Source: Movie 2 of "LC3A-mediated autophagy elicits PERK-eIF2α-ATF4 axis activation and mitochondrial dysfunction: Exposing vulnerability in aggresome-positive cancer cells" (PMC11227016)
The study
The authors use tetracycline to switch on LC3A, an autophagy protein of the LC3 family, in CCHE-45 choroid plexus carcinoma cells. These cells normally have LC3A silenced and contain aggresomes (misfolded proteins enclosed in a vimentin cage). The authors examine what LC3A expression does to the cells.

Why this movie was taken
It follows the GFP-LC3A fusion protein in living, stably transfected cells after tetracycline induction. Green is GFP-LC3A; no other marker is visible in the frames supplied. It is a single-panel confocal fluorescence view with two cells in the field. The printed clock runs from 0.00 to 86.28 min, about 0.5 min per distinct image if evenly spaced. Scale bar 10 µm. The caption says only "Movie 2", so the cell line and construct are inferred from the text; the time after induction at which filming began, and whether any drug was added, are not stated for this file.

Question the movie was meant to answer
Where in the cell is GFP-LC3A found after induction, and does its distribution change over time?

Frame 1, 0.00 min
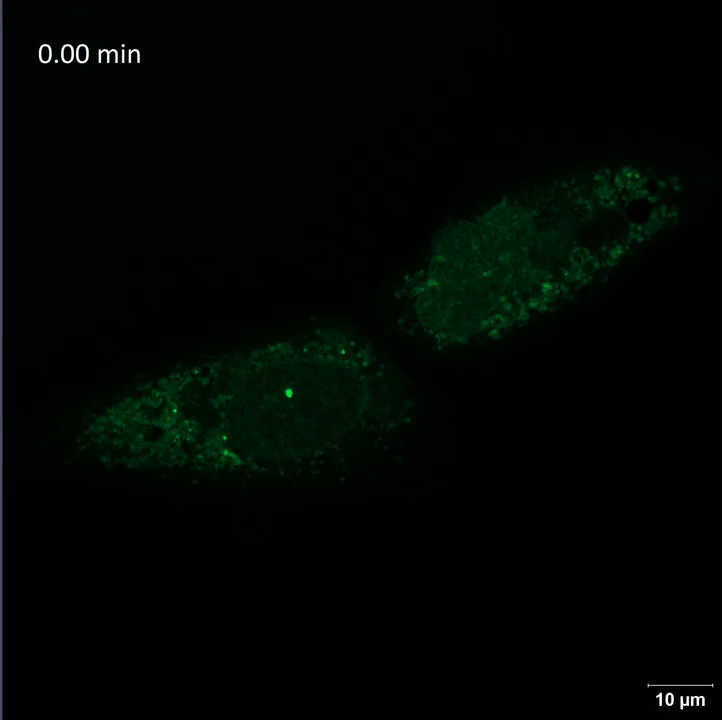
Two cancer cells, inferred to be CCHE-45, have been made to express the autophagy protein LC3A, which they normally silence. In autophagy generally, soluble LC3 moves through cytosol and nucleus until it is coupled to phosphatidylethanolamine on a growing phagophore. There it helps capture cargo, often through receptors such as p62, before the autophagosome fuses with a lysosome. GFP-LC3A can therefore report both the free pool and the membrane-bound pool, though GFP fades in acidic lysosomes. The movie asks where restored LC3A goes, and whether it redistributes, in cells burdened with aggresomes.

Both cells already contain the fusion protein, much of it on crowded granules and small vesicles in the cytoplasm around the nucleus and toward the tapered ends. A few granules in the upper cell look ring-like, which would fit LC3A on vesicle membranes. Round dark spaces exclude it, probably vacuoles or lipid droplets. The nuclei hold a weaker diffuse pool, stronger in the upper cell. The lower cell has one compact focus, about 1 µm across, within its nuclear outline; it could be a nuclear assembly, a structure pressed against the nucleus, or a GFP-LC3A aggregate. Without vimentin or lysosome markers, neither aggresome contact nor autophagic flux can be judged yet.

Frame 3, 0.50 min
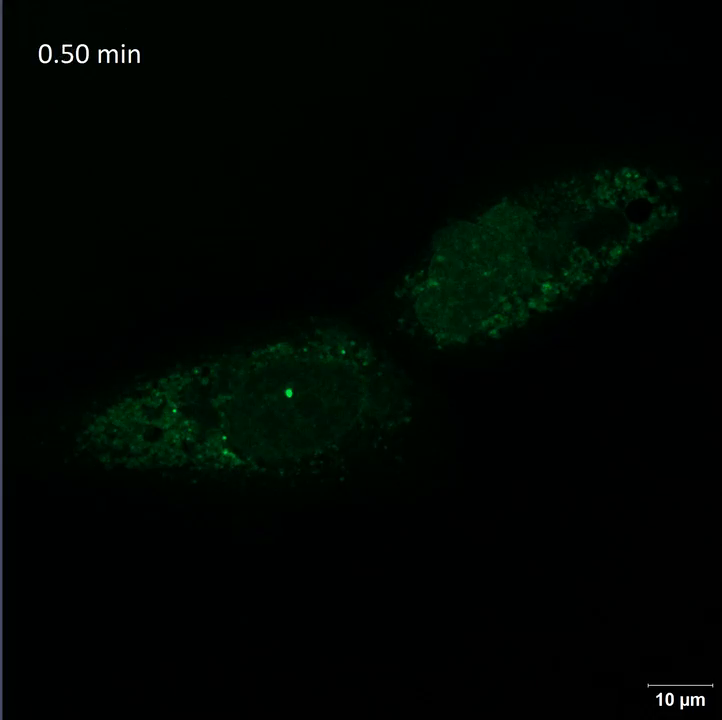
GFP-LC3A keeps the same distribution over this half minute, with no clear recruitment to new structures or loss from existing ones. The compact focus within the lower cell's nuclear outline and the brightest cytoplasmic puncta, including the pair at the nuclear edge, hold their positions to within a few tenths of a micrometre. In other cells, vesicles hauled by dynein or kinesin move at up to about a micrometre per second, so these puncta show no sustained transport between the two time points. They are probably tethered or trapped in crowded cytoplasm. The focus's stability fits a compact assembly but does not settle whether it lies inside the nucleus.

The dimmer granules shimmer slightly, which could be local jiggling or focus noise. Autophagosomes generally take several minutes to form, so this short stillness says little about whether autophagy is active; it mainly gives a baseline for later redistribution.

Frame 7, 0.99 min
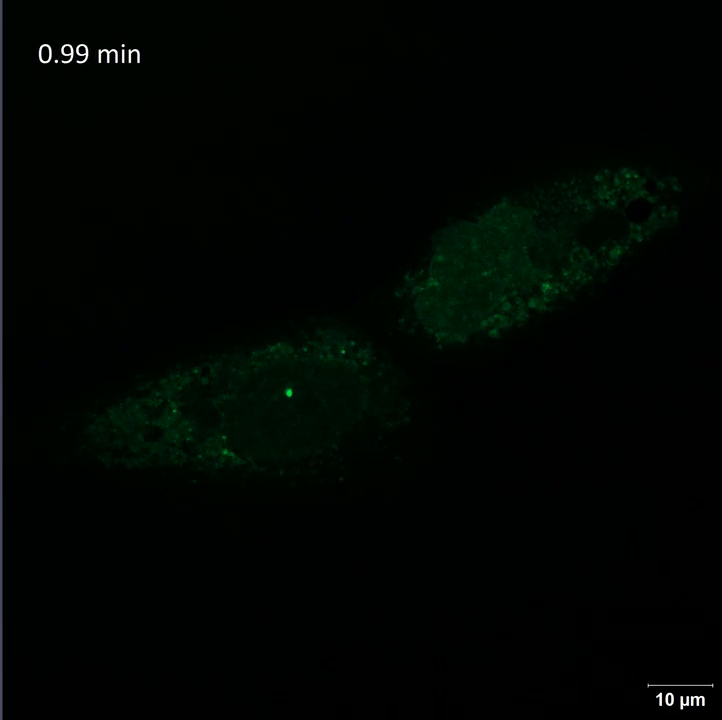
GFP-LC3A keeps its arrangement in both cells, but the signal from the lower cell's cytoplasm drops, most clearly in its tapered end and in the puncta at the nuclear edge. One of that nuclear-edge pair is now much fainter without having moved away. The upper cell dims less, and the compact focus within the lower cell's nuclear outline stays bright and in place.

Half a minute is too short for lysosomes to degrade this much LC3A across a whole cytoplasm. The dimming is also spread over granules and diffuse background alike, so it does not look like LC3A leaving membranes for the soluble pool. A slight focus shift in the lower cell, perhaps with some photobleaching, is the likelier cause. A single punctum could still have been quenched by lysosomal acid or drifted out of the optical section, but this movie cannot separate those. The focus persisting while its surroundings fade fits a dense, GFP-LC3A-rich assembly.

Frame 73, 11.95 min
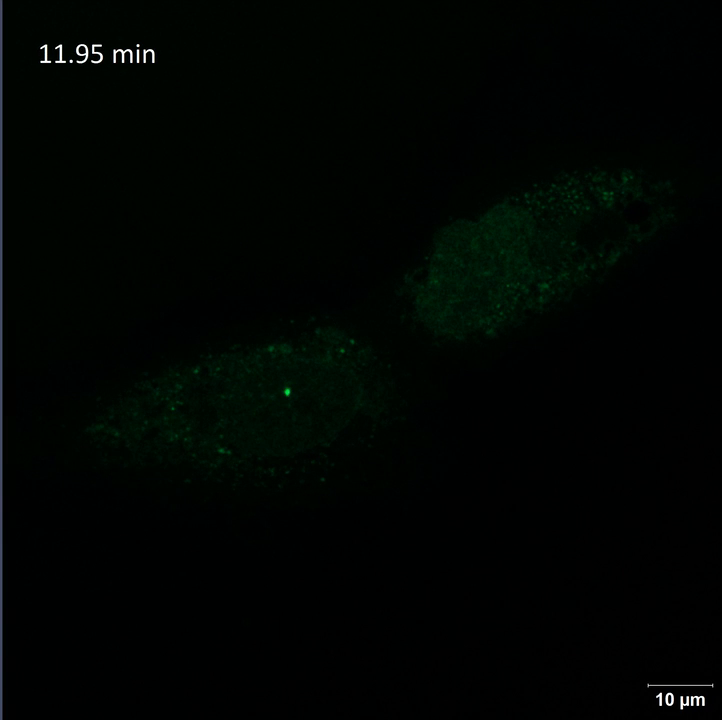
In the upper cell, GFP-LC3A shifts from crowded clumps along the flank to many fine, separate puncta, mostly in the cytoplasm between the nucleus and the tapered end. They are faintly visible by about 8 to 10 min and distinct by 11.95 min. This pace would suit LC3A being coupled to new phagophores, which typically mature over several minutes. But the large dark vacuole also loses its crisp edge as the puncta sharpen, so the optical section may instead have drifted into a layer of existing vesicles. New autophagosomes are therefore possible, not shown.

Both cells are dimmest near 10 min, nuclei included, and then partly recover: the lower nucleus is as bright at 11.95 min as at 0.99 min. Photobleaching or lysosomal turnover would not reverse like that, so a shifting focal plane is the likelier main cause of the dimming. The lower cell's clumps also thin to scattered puncta. Its compact focus moves only about 0.3 µm in 11 min and stays brightest, so it behaves as an anchored, long-lived assembly rather than a freely moving autophagosome.

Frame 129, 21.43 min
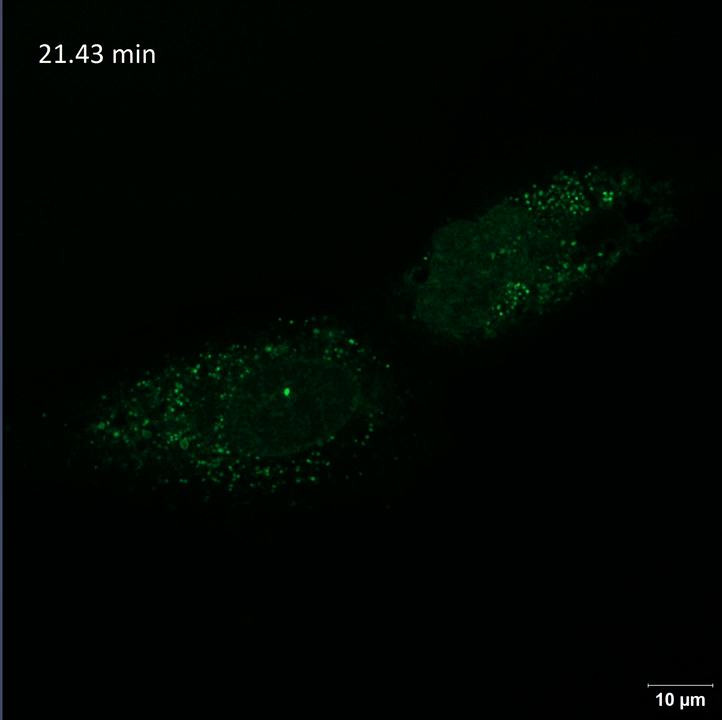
Both cells now concentrate much more GFP-LC3A on puncta. The lower cell fills the cytoplasm around its nucleus and toward its tapered end with discrete puncta, and the upper cell brightens the groups already present beside its nucleus, including a tight cluster near its tapered end that stays in place. The puncta gain gradually until about 20 min, then jump by 21.43 min. The nuclear pools change much less, as would be expected if LC3A were being lipidated onto membranes, either newly formed or already present.

The jump occurs in both cells at once, while the lower nuclear edge and the upper cell's vacuoles sharpen, so better focus probably contributes.

A ring about 1.5 µm across beside the lower nucleus, already recognisable by about 14 to 16 min, fits LC3A on a vesicle membrane, either a large autophagosome or an LC3-decorated endolysosome. The compact focus remains anchored, suggesting it is separate from the vesicle population.

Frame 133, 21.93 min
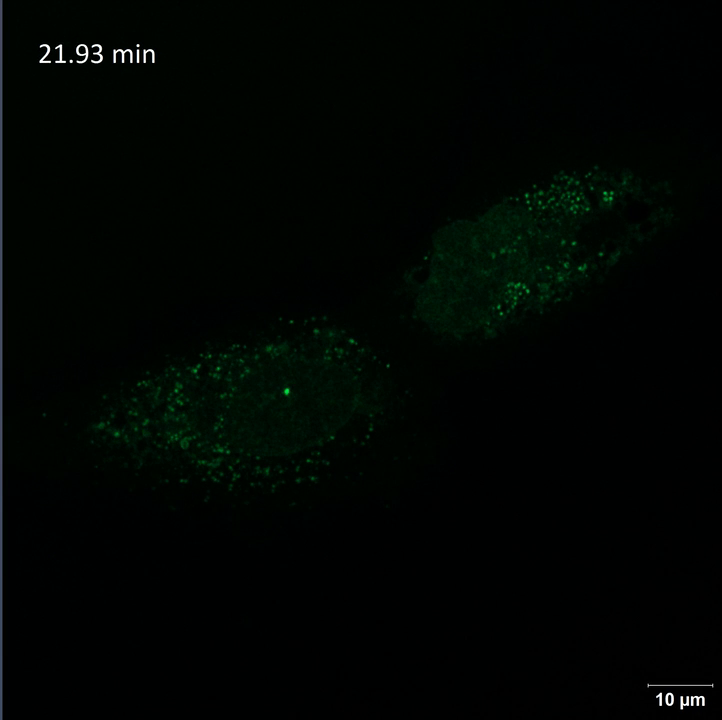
GFP-LC3A keeps its vesicle-like distribution in both cells, but its signal weakens within half a minute. The lower cell's puncta, diffuse nuclear pool and nuclear rim all fade, while most puncta remain recognisable in the same places. LC3 leaving membranes should lower the puncta and raise the soluble pool, and lysosomal quenching should pick off individual vesicles. Neither pattern fits a loss shared by both pools, so a small focus or detection change is more likely. This partial reversal also makes rapid LC3A recruitment a poor explanation for the jump at 21.43 min; the slower gain before it remains the better candidate for real membrane association.

The ring beside the lower nucleus keeps its shape and position, which supports a discrete vesicle rather than a chance arrangement of puncta. The upper cell's tight cluster also stays together, consistent with vesicles tethered or confined locally. The compact focus remains anchored, though slightly dimmer.

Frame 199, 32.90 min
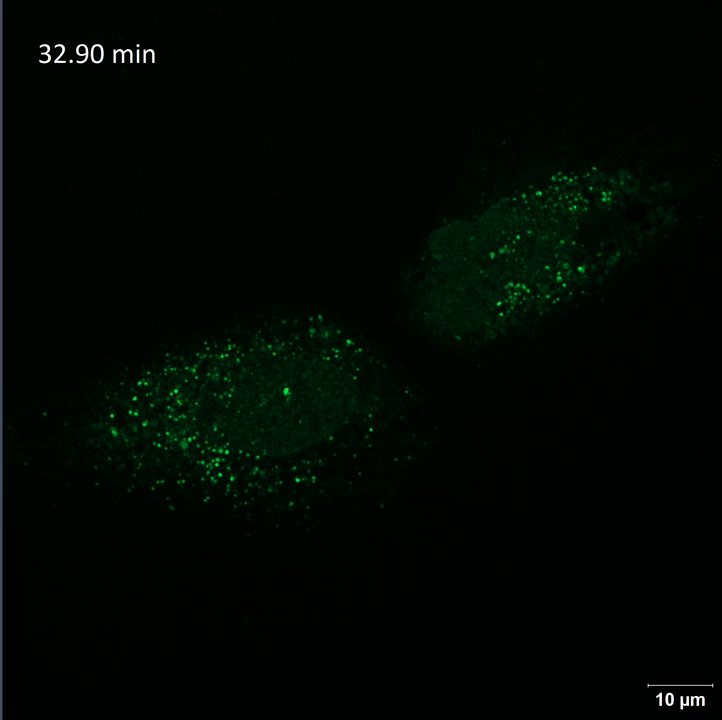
GFP-LC3A becomes more concentrated on discrete puncta in both cells. In the lower cell they brighten until about 29 to 30 min and then change little; its nuclear haze also rises, by roughly half, but much less than the puncta. That pace would suit continued LC3A lipidation onto autophagosomes, or vesicles enlarging by fusion. The upper cell gains bright puncta as well, many of them over or beside its nucleus, while the group near its tapered end looks sparser by 32.90 min. No fusion can be followed in either cell.

The optical plane has probably also drifted. The vacuole beside the upper nucleus fades from view, puncta appear farther out around the lower cell, and its nuclear edge softens. Only about six in ten of the lower cell's brightest puncta still have a partner in the same place, so some of the gain may be other vesicles entering the section.

The ring beside the lower nucleus fills into a solid patch without moving. The section may now graze the vesicle's LC3A-coated cap, or its lumen may have gained LC3A-bearing material. The anchored focus acquires a small adjoining spot from about 27 min, so it may be a composite structure rather than a single body.

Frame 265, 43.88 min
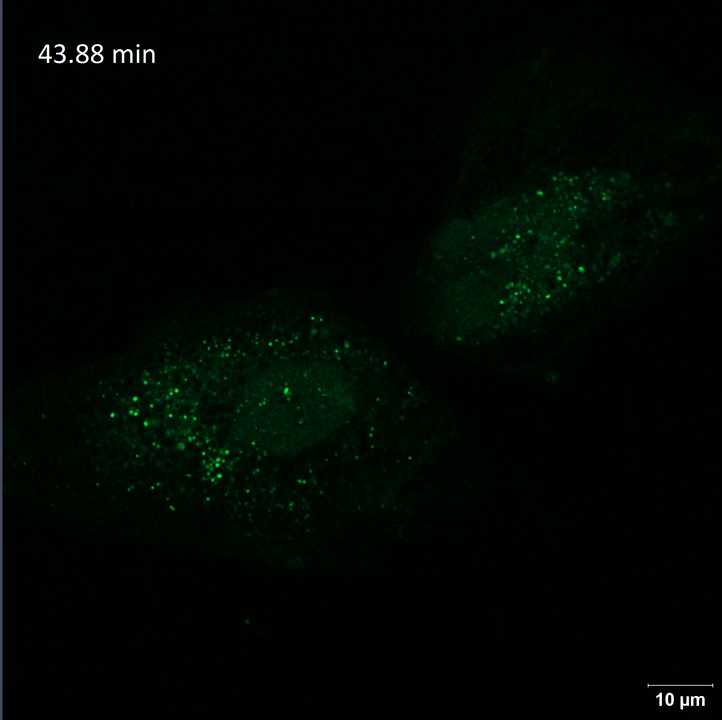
GFP-LC3A now appears on fewer, dimmer puncta in both cells, with the steepest loss in the lower cell by about 38 min. Its diffuse nuclear pool becomes slightly clearer, whereas the upper nucleus does not brighten. LC3A removal from membranes by ATG4 or vesicle clearance in lysosomes could contribute. However, the lower nuclear outline also narrows and sharpens as faint, thin cytoplasm emerges around both cells, so the optical section has probably moved toward the attached side. The large ring-shaped vesicle beside the lower nucleus, a filled patch at 32.90 min, shrinks in place to a compact spot, as a section leaving a rounded vesicle through its cap would show.

The newly visible outer cytoplasm holds diffuse LC3A but few puncta, so in this section the vesicles are concentrated around the nucleus. In other cells, Rab7-RILP-dynein transport carries late autophagosomes there [PMC4906411]. The lower cell's tight cluster beside the nucleus persists for 11 min, consistent with local tethering.

The anchored focus keeps its position and adjoining spot but dims. Fine spots now lie within the same nuclear outline; they could be nuclear assemblies or vesicles beneath the nucleus.

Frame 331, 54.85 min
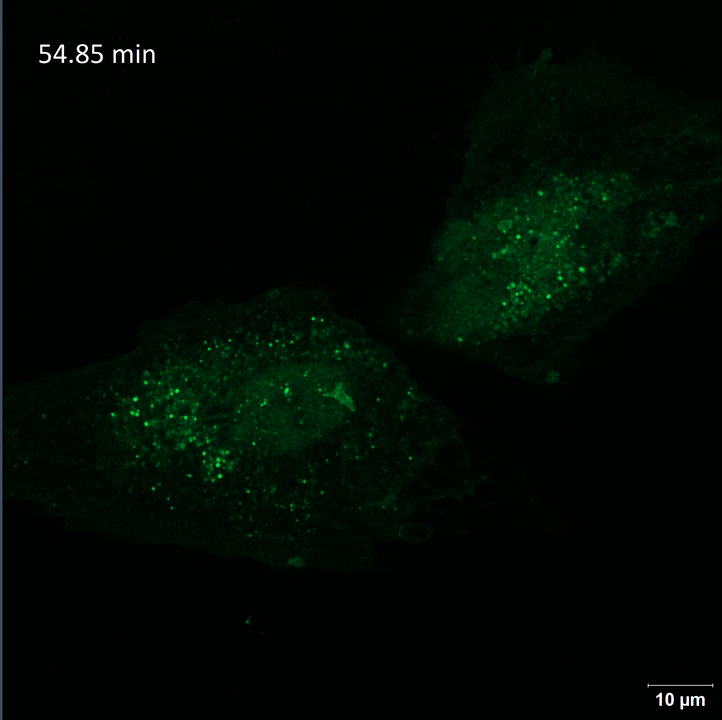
The diffuse GFP-LC3A pool begins to rise in both cells, by about a third in the lower nucleus and half in the upper, and in the outer cytoplasm too, while established puncta on average keep their brightness. New LC3A made under tetracycline would fill the soluble pool this way if the drug is still present, as would release from membranes by ATG4; a detection change is not excluded.

GFP-LC3A also marks broad, irregular patches. In the lower cell, a faint patch at one end of the nuclear outline strengthens in place from about 47 min into an angular body with side branches, about 5 µm along its longest axis. In the upper cell, a faint ring-like outline near the nucleus at about 51 to 53 min looks filled, about 2 µm wide, by 54.85 min. Both are too large and misshapen for typical autophagosomes. They could be LC3A-coated membrane or protein aggregates, and aggresome contact cannot be tested without vimentin.

Both cells' thin outer cytoplasm and spiky edges become clear, already at their full extent, so the section has probably kept moving toward the attached surface rather than the cells spreading; existing folds or deposits beneath the nucleus would come into view the same way.

Nearly all the brightest puncta and the compact focus hold their positions, which argues against wholesale vesicle clearance.

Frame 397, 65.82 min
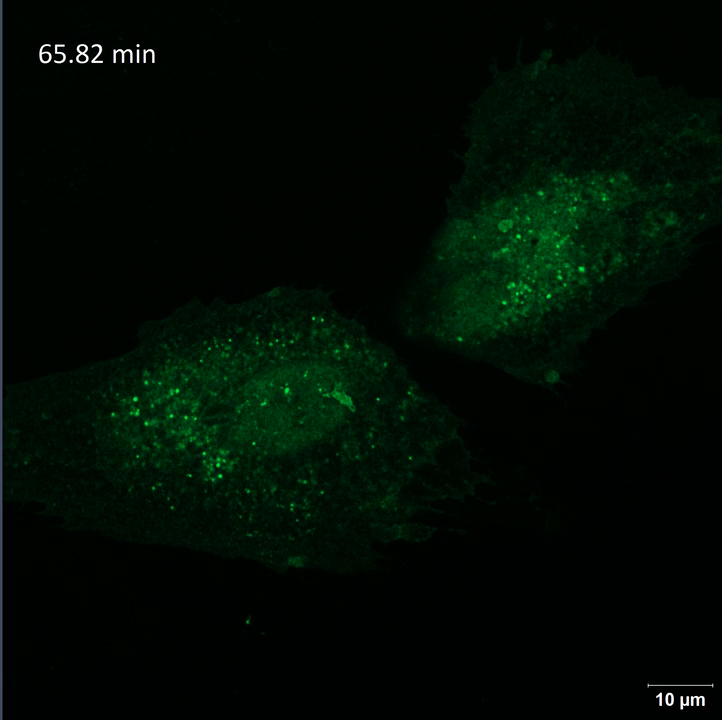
GFP-LC3A stays on largely the same perinuclear vesicles for another 11 min, with no wholesale clearance or sustained transport. The upper cell's tight cluster, the lower cell's cluster beside its nucleus and the compact focus all hold position. The diffuse pool keeps rising, by about a quarter to a third in both nuclei. Puncta in both cells brighten by about a third to a peak near 59 min and then fall back to where they began. ATG4 acting on both cells in step is unlikely, so focus or detection probably drives the transient; the lasting rise in soluble LC3A could include new synthesis. The cells' spiky margins also sharpen, so the section probably still drifts toward the attached surface.

The stillness is not special to vesicles: once visible, the margin's spikes barely move either. In cultured cells such protrusions are usually dynamic, so a quiescent, cooled, stressed or no longer viable cell is as good an explanation as vesicle tethering.

The large patches gain definition. The lower cell's angular body keeps a stem about 1.4 µm wide as its broad end thins to a hollow-looking branch, and the upper cell's body looks filled and slightly mottled. LC3A on a large endolysosome, a basal membrane fold or an aggregate all remain possible.

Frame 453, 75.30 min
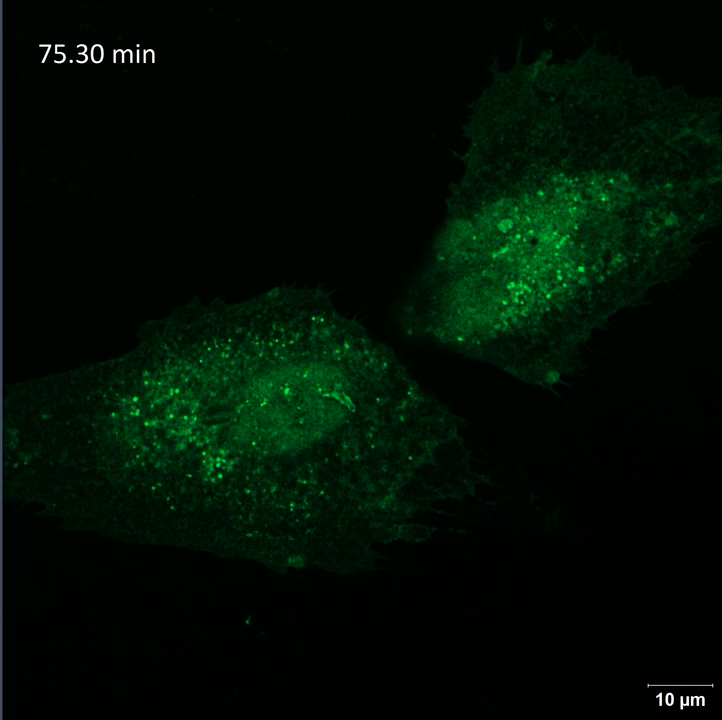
Both cells show more diffuse GFP-LC3A, in the nuclei and the surrounding cytoplasm, while largely the same vesicles stay in place. The haze in both nuclei rises by about 45% over the interval, most steeply from 67 to 70 min, when many puncta brighten too. By 75.30 min many lower-cell puncta have dimmed again, but the nuclear haze remains, so they stand out less. New synthesis, if tetracycline is still present, would add to the soluble pool, as could ATG4 releasing LC3A from membranes. However, the two nuclei rise and waver in step, which independent cells would not be expected to do minute by minute, so focus or detection contributes at least to the short swings.

The lower cell's strip at the end of the nucleus keeps its width of about 1.3 µm, but its interior dims relative to its edges between about 67 and 71 min, leaving a slender, curved, tube-like outline. A rim with a dimmer interior favours LC3A on or beside a membrane, such as an endolysosome or a fold, over a solid aggregate. Clearing of the interior or a slightly different slice could each produce it. The upper cell's body barely moves and looks filled and mottled rather than rimmed.

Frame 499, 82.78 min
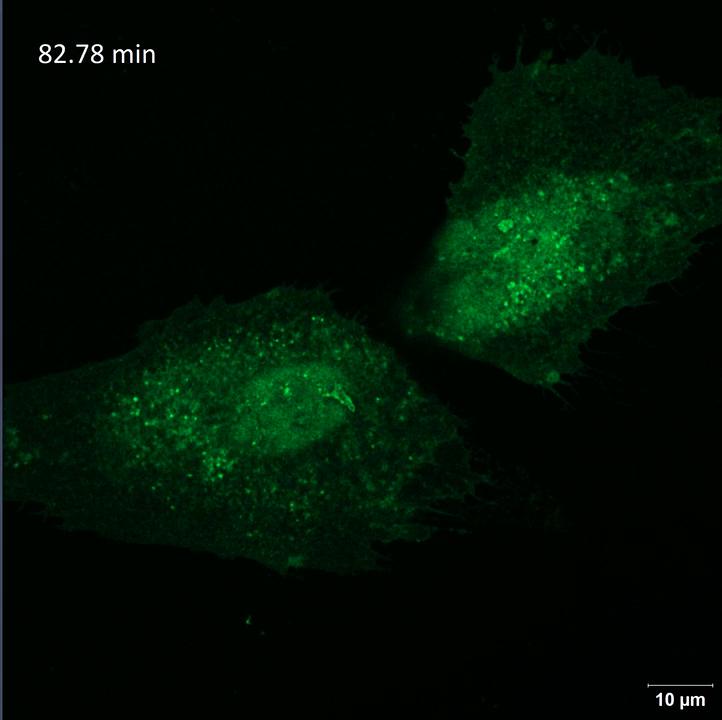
GFP-LC3A stays on largely the same perinuclear vesicles in both cells, but puncta stand out less against the diffuse nuclear pools. Both pools dim together until about 81 min, puncta by over a third and nuclei by less than a tenth. By 82.78 min the nuclear haze has climbed about a fifth above its 75.30 min level in both cells, whereas puncta recover only to about three quarters in the lower cell and nine tenths in the upper. ATG4 releasing LC3A from membranes or new synthesis could favour the soluble pool. However, changes this fast in two cells at once, sharpest in small structures, point mainly to focus or detection, and fine fibres at the upper cell's margin also become clearer.

The slender outline at the end of the lower nucleus keeps its position and its width of about 1.3 µm, with a bright rim and a dim interior, while the small dark spaces at its ends become less distinct. The compartment is therefore not visibly opening or closing. Its persistent rim still favours LC3A on or beside a membrane over a solid aggregate. The compact focus and the upper cell's tight cluster remain anchored, so vesicle clearance is still not evident.

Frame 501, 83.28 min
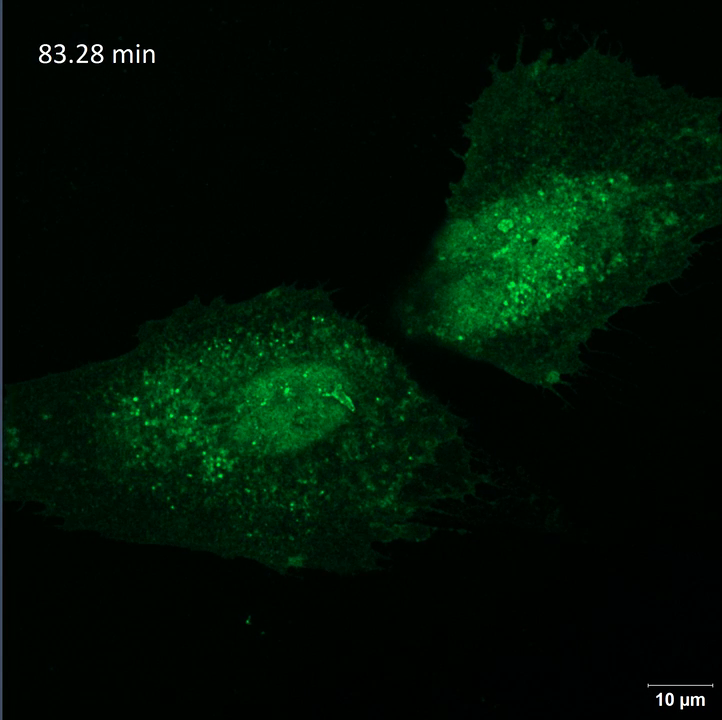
GFP-LC3A stays on the same vesicles over this half minute, with no clear recruitment, clearance or sustained transport. Diffuse and vesicular signals brighten together in both cells, by about 13% in each nucleus and about 16% on the puncta. LC3A lipidation would instead move signal from the soluble pool to puncta, and new protein could hardly appear this fast in both cells equally, so a focus or detection change is likelier. The compact focus in the lower cell, the cluster beside its nucleus and the upper cell's tight cluster all hold position.

The rimmed body at the end of the lower nucleus keeps its width, position and side branch, with two bright edges and a dimmer interior. It shows no remodelling beyond the flicker between neighbouring time points, as expected of a stable membrane structure.

